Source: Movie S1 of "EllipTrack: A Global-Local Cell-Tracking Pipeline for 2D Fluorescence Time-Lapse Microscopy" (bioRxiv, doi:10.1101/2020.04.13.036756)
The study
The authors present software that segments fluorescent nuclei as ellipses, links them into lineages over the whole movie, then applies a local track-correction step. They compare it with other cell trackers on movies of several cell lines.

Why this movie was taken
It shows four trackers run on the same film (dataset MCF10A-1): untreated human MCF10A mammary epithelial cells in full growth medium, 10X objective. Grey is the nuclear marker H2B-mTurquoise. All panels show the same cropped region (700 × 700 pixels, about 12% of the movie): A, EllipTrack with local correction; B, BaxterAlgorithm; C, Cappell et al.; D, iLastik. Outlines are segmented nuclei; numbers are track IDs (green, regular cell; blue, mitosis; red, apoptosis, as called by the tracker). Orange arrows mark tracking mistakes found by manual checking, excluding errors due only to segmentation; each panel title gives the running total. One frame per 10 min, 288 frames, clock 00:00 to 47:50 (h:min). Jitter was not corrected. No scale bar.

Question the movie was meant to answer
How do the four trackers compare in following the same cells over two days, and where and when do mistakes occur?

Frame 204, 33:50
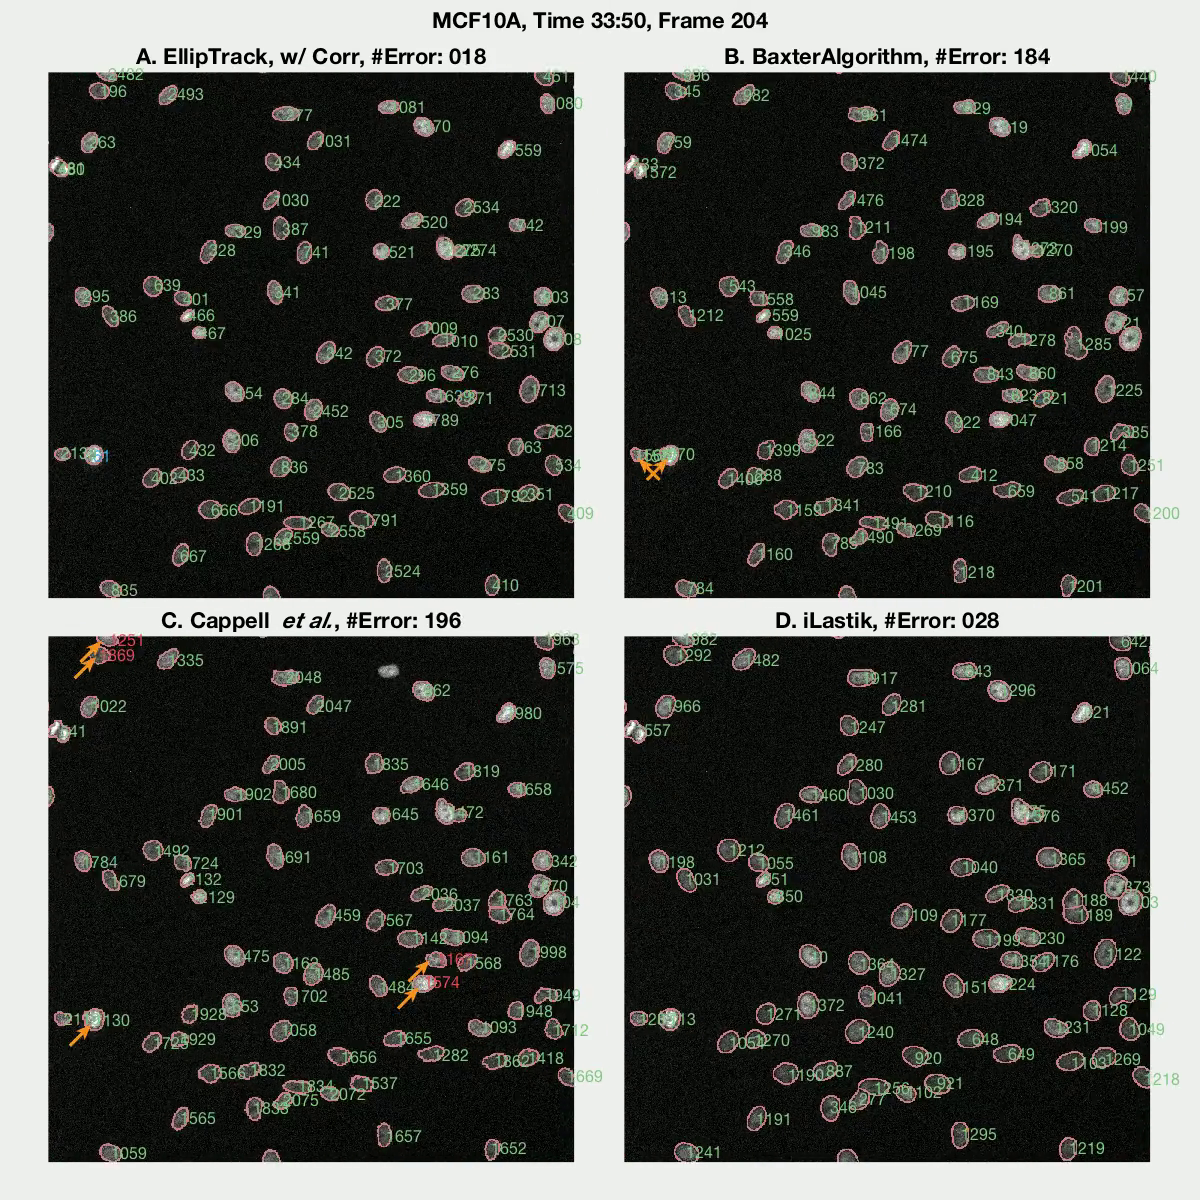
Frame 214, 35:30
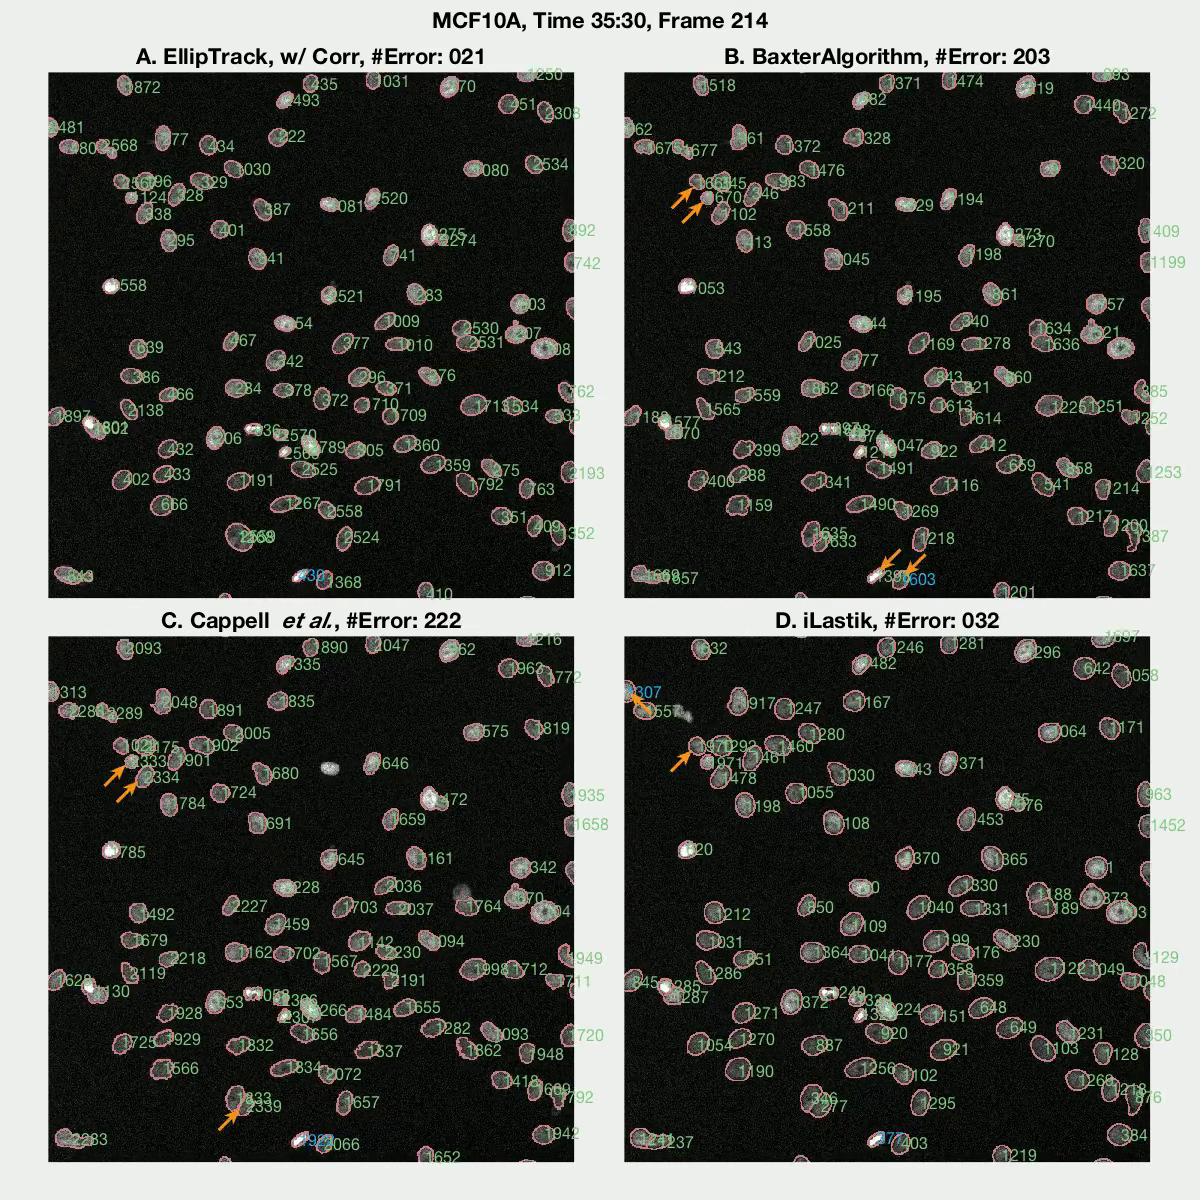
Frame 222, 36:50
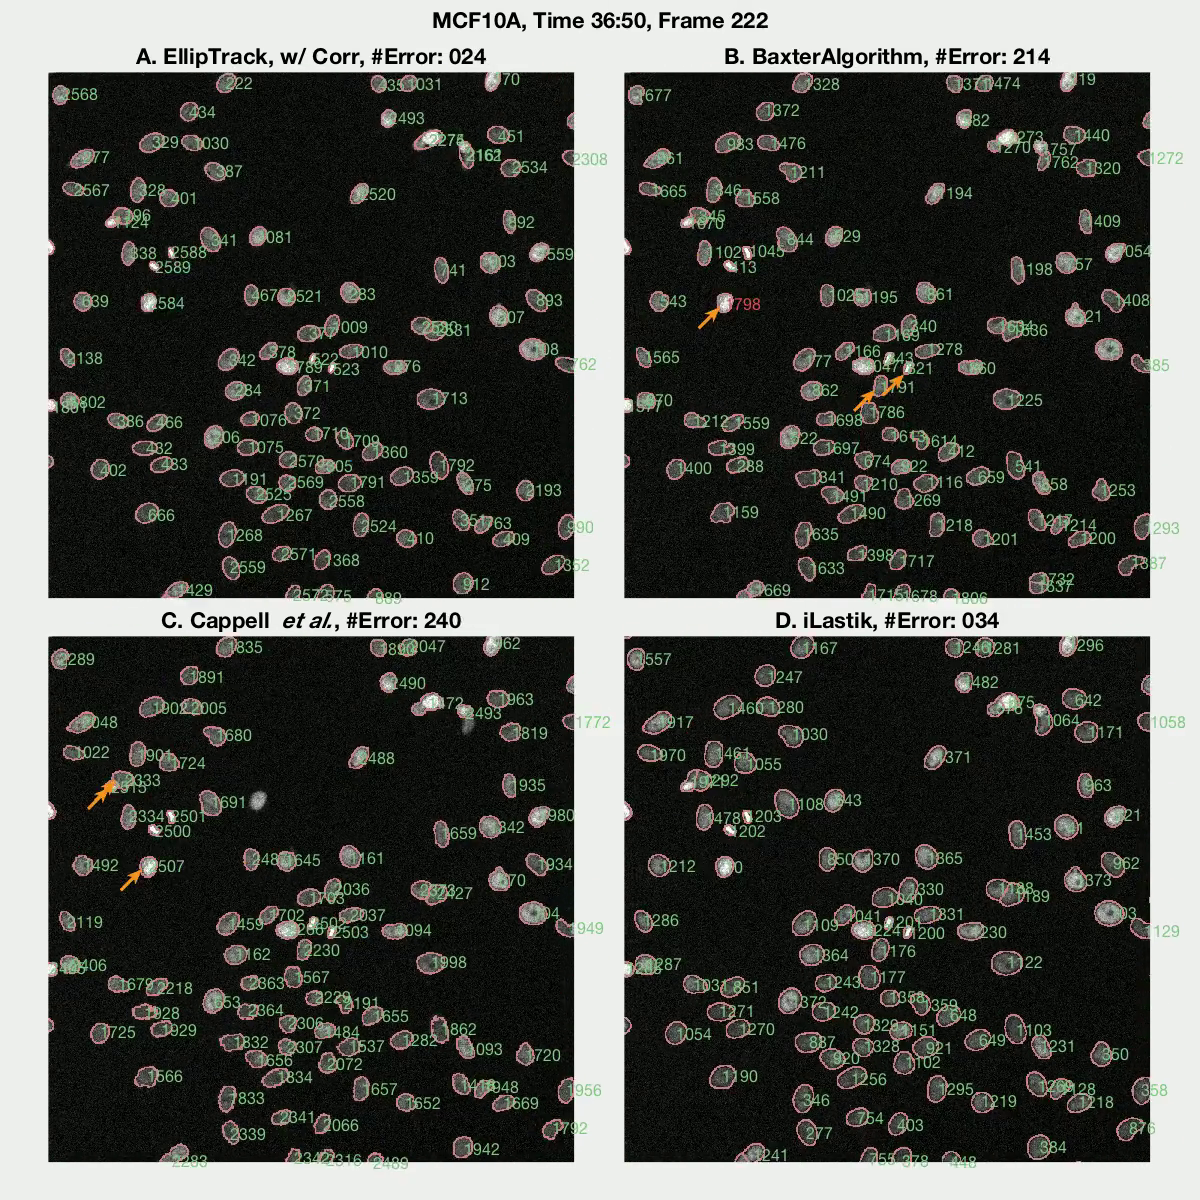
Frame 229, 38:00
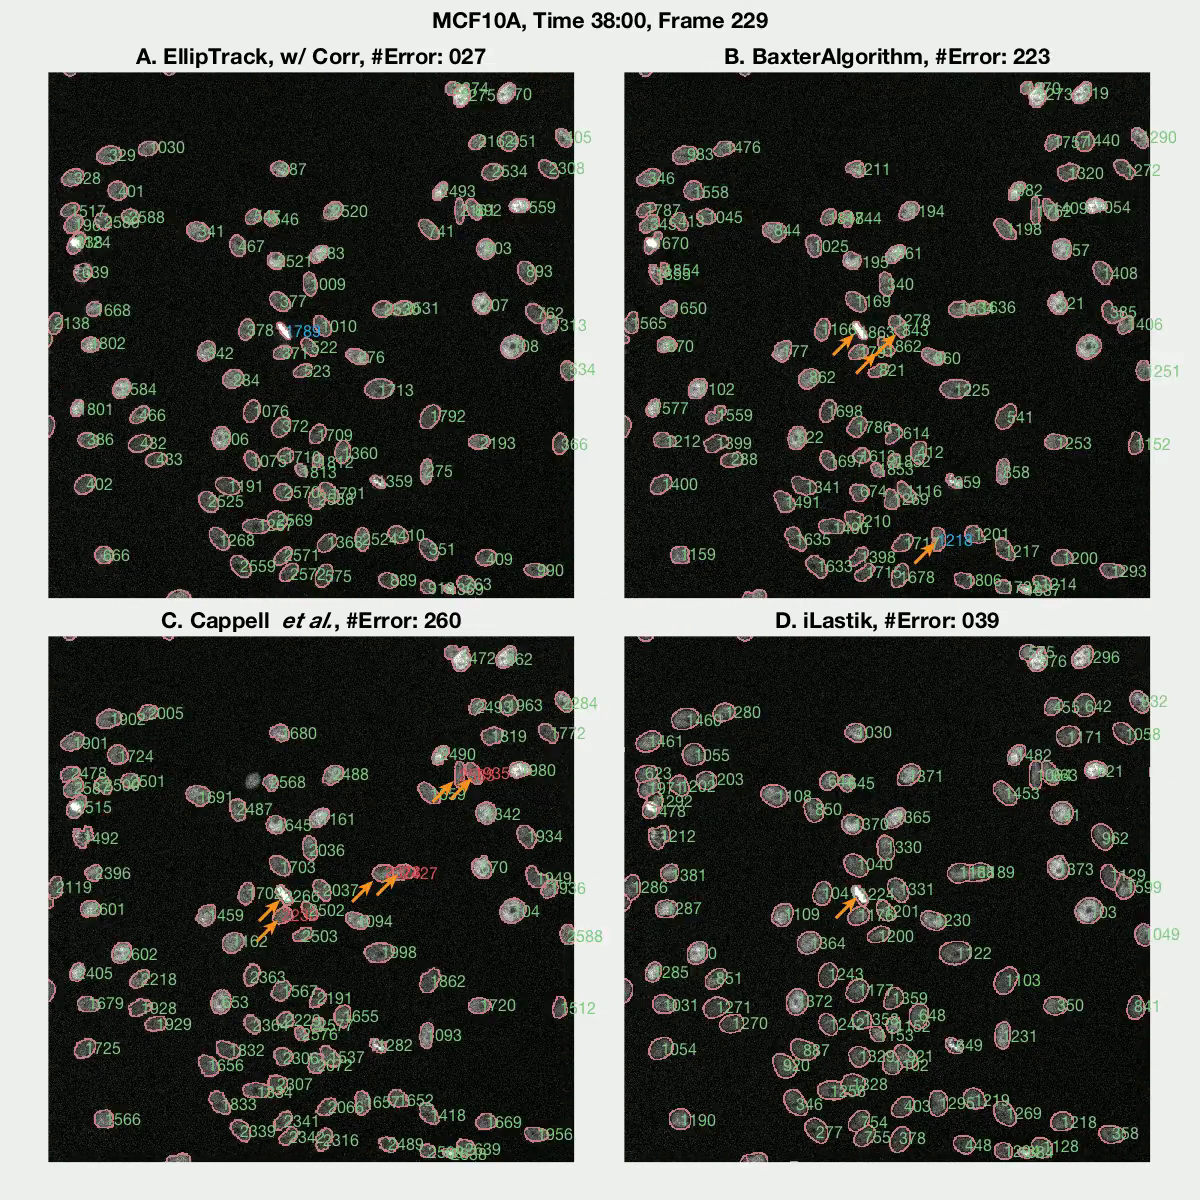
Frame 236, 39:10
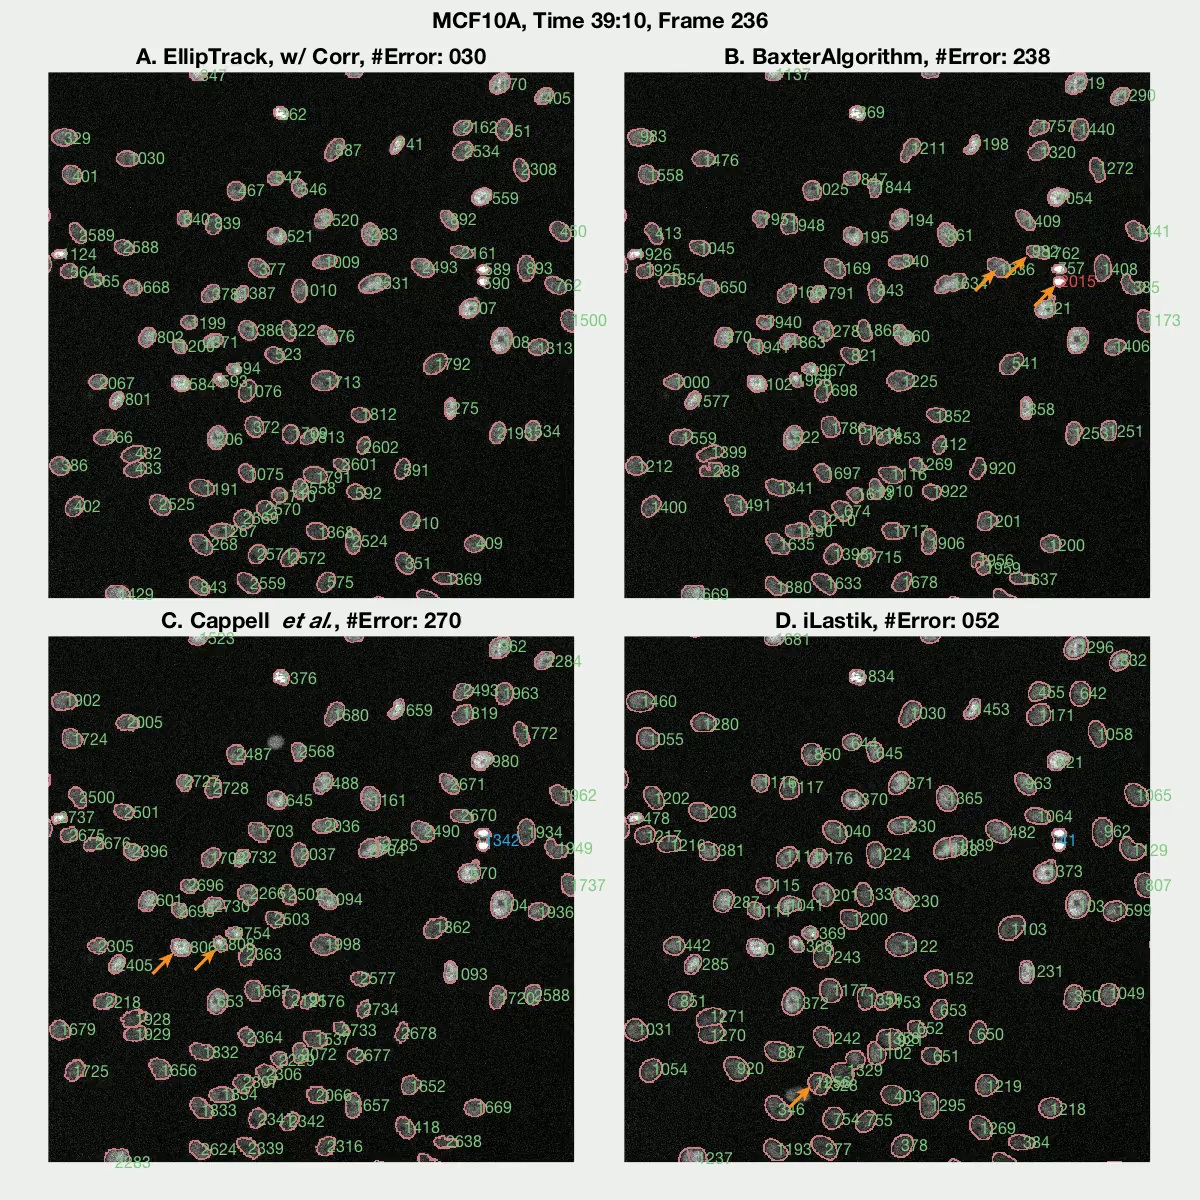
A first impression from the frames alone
Two reunited sister nuclei share one tripolar mitosis. Seen: sisters separate by 29:30, stay about one nuclear length apart, lie together from about 33:20, then form one ring (43:10), a three-armed plate and three masses (43:40). Known: extra centrosomes can make spindles multipolar. Inference: cytokinesis failed or regressed after nuclei had looked separate for hours, leaving a binucleate cell with doubled centrosomes. Cell-cell fusion is another route. In an untreated, non-transformed line this gives a direct path from normal division to likely aneuploid progeny.

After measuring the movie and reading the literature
Two parted sister nuclei later divide three ways
In one cell of an untreated human breast cell line, two sister nuclei moved apart after a normal-looking division, came back together about four hours later, doubled their DNA-marker signal side by side, and then divided as one into three nearly equal nuclei.

This is one lineage in one movie, and the mechanism is untested: there is no membrane, centrosome or chromosome marker. The event itself is real.

After the four panels were merged to strip overlays, one nucleus forms an edge-on plate at 28:50 and splits at 29:00. The sisters move apart to 41 pixels between centres at 31:40, about two nuclear lengths, with clear background between. They turn back and touch by about 33:20, then stay together for ten hours. That is unusual here: of 73 sampled starts of close pairs, the four longest runs (44-59 frames) all belong to this pair, and the only other run of 16 frames or more is one nucleus cut in two by segmentation. An earlier version of this control failed to recover the pair itself and was dropped.

Pooled histone signal rises from about 304 to 594 while the field's median nucleus stays near 200, as expected if two daughter genomes replicate once. At 43:10 there is a single ring; then one compact three-armed plate; at 43:40 three masses of about a third each. A dimmer neighbour is separately visible. Two independent sister divisions would give four masses. Masses are good to about 25%; the plate itself reads low.

From 45:00 two of the three daughters touch again until the film ends, 17 frames, while the third leaves. That resembles incomplete cytokinesis after a three-way division, but contact does not prove a shared cell.

The best account is late cytokinesis failure, a binucleate tetraploid cell and one tripolar mitosis. A shared mitosis is strongly supported; regression versus fusion after true separation cannot be told apart; aneuploidy is inferred. I found no second three-way division beside 113 automatic two-body candidates, several of them false, and cannot give a reunion rate.

The source paper does not describe the event. It names multipolar mitosis and fusion as behaviours its software does not consider, and its authors marked this plate as a tracking error. All four figures were opened; none shows it.

The biology is known. Chrysotile-treated RPE-1 sisters approach and fuse hours after division, multinucleated cells divide multipolarly, and two of three products fuse (PMC4891019). Unperturbed MCF10A make tripolar divisions at about 1-2%, with associated cytokinesis failure (PMC13325660). What remains new is one unbroken, mass-balanced record in an untreated culture: a clean example, not a new phenomenon.

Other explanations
1. Complete abscission, then sister-sister membrane fusion: about 14%. PMC4891019 describes some apparently resolved bridges followed by fusion. Not separable here.
2. Two unfused touching sisters dividing in synchrony: about 3%. Predicts two plates and four masses of ordinary size; seen are one ring, one three-armed plate and three masses, each about 1.5 times the median candidate daughter (143). That ratio alone is weak because H2B brightness varies between cells; mass shares within the lineage carry the argument.
3. Third mass is a neighbour, or identity swap: about 1%. The neighbour is visible throughout as a separate dimmer nucleus.
4. Tripolar for another reason (inherited extra centrosome, pole splitting) as sole cause: about 2%; no centrosome data.
5. Display or splice artefact: under 1%. Four panels agree, 0.01% of pixels above 250, field median flat.

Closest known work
Nearest: PMC4891019 (opened by passages). Chrysotile-treated RPE-1 and lung cancer cells: regression after 4-16 h, e.g. an RPE-1 pair that approached and fused after 7 h; multinucleated cells dividing multipolarly; three-way divisions in which two products fused. Same: every step seen here. Differs: fibre-treated, multipolar mitoses not observed in controls, not MCF10A, steps shown in separate cells in the passages read.
PMC13325660 (opened by passages): spontaneous multipolar mitosis in unperturbed MCF10A, about 1-2%, mostly tripolar, with cytokinesis failure during or after it; it states that multipolar mitoses are often preceded by cytokinesis failure. Same: line, no treatment, outcome. Differs: no single lineage with hours-late sister reunion in the passages read; its supplement was not available.
PMC3208627 (opened by passages): cytochalasin-made binucleate N/TERT-1 keratinocytes, 12% multipolar with normal p53. Differs: drug-induced.
PMC5355243 and PMC6721694 (abstracts only): asbestos or heat, binucleate or fused cells, then multipolar division.
Left as new: one continuous record of these known steps in one untreated MCF10A lineage, with mass balance.

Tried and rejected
Neighbour as third mass: rejected. Two overlapping independent mitoses: rejected by one ring, three masses and mass shares. Label or tracker error: rejected on label-free images. Intensity drift: rejected, field median flat. Other three-body divisions: none convincing.
Failed or uninformative measurements: a first contact-duration control by track pairs found no pair of at least 16 frames, and gave this pair itself only 12, so it failed its positive control and is discarded. Its replacement recovers the pair. Following the re-approaching sisters at 160 and 188 drifted onto other cells. Of 20 smooth sister tracks none was closer than 25 px at 60 frames, but such tracks are selected for staying separable. In the late contact run, another 17-frame hit (186,269 at frame 271) has the summed mass of about one nucleus and was not inspected. Absolute brightness as a ploidy test: not used, some candidate mothers read 380-440.

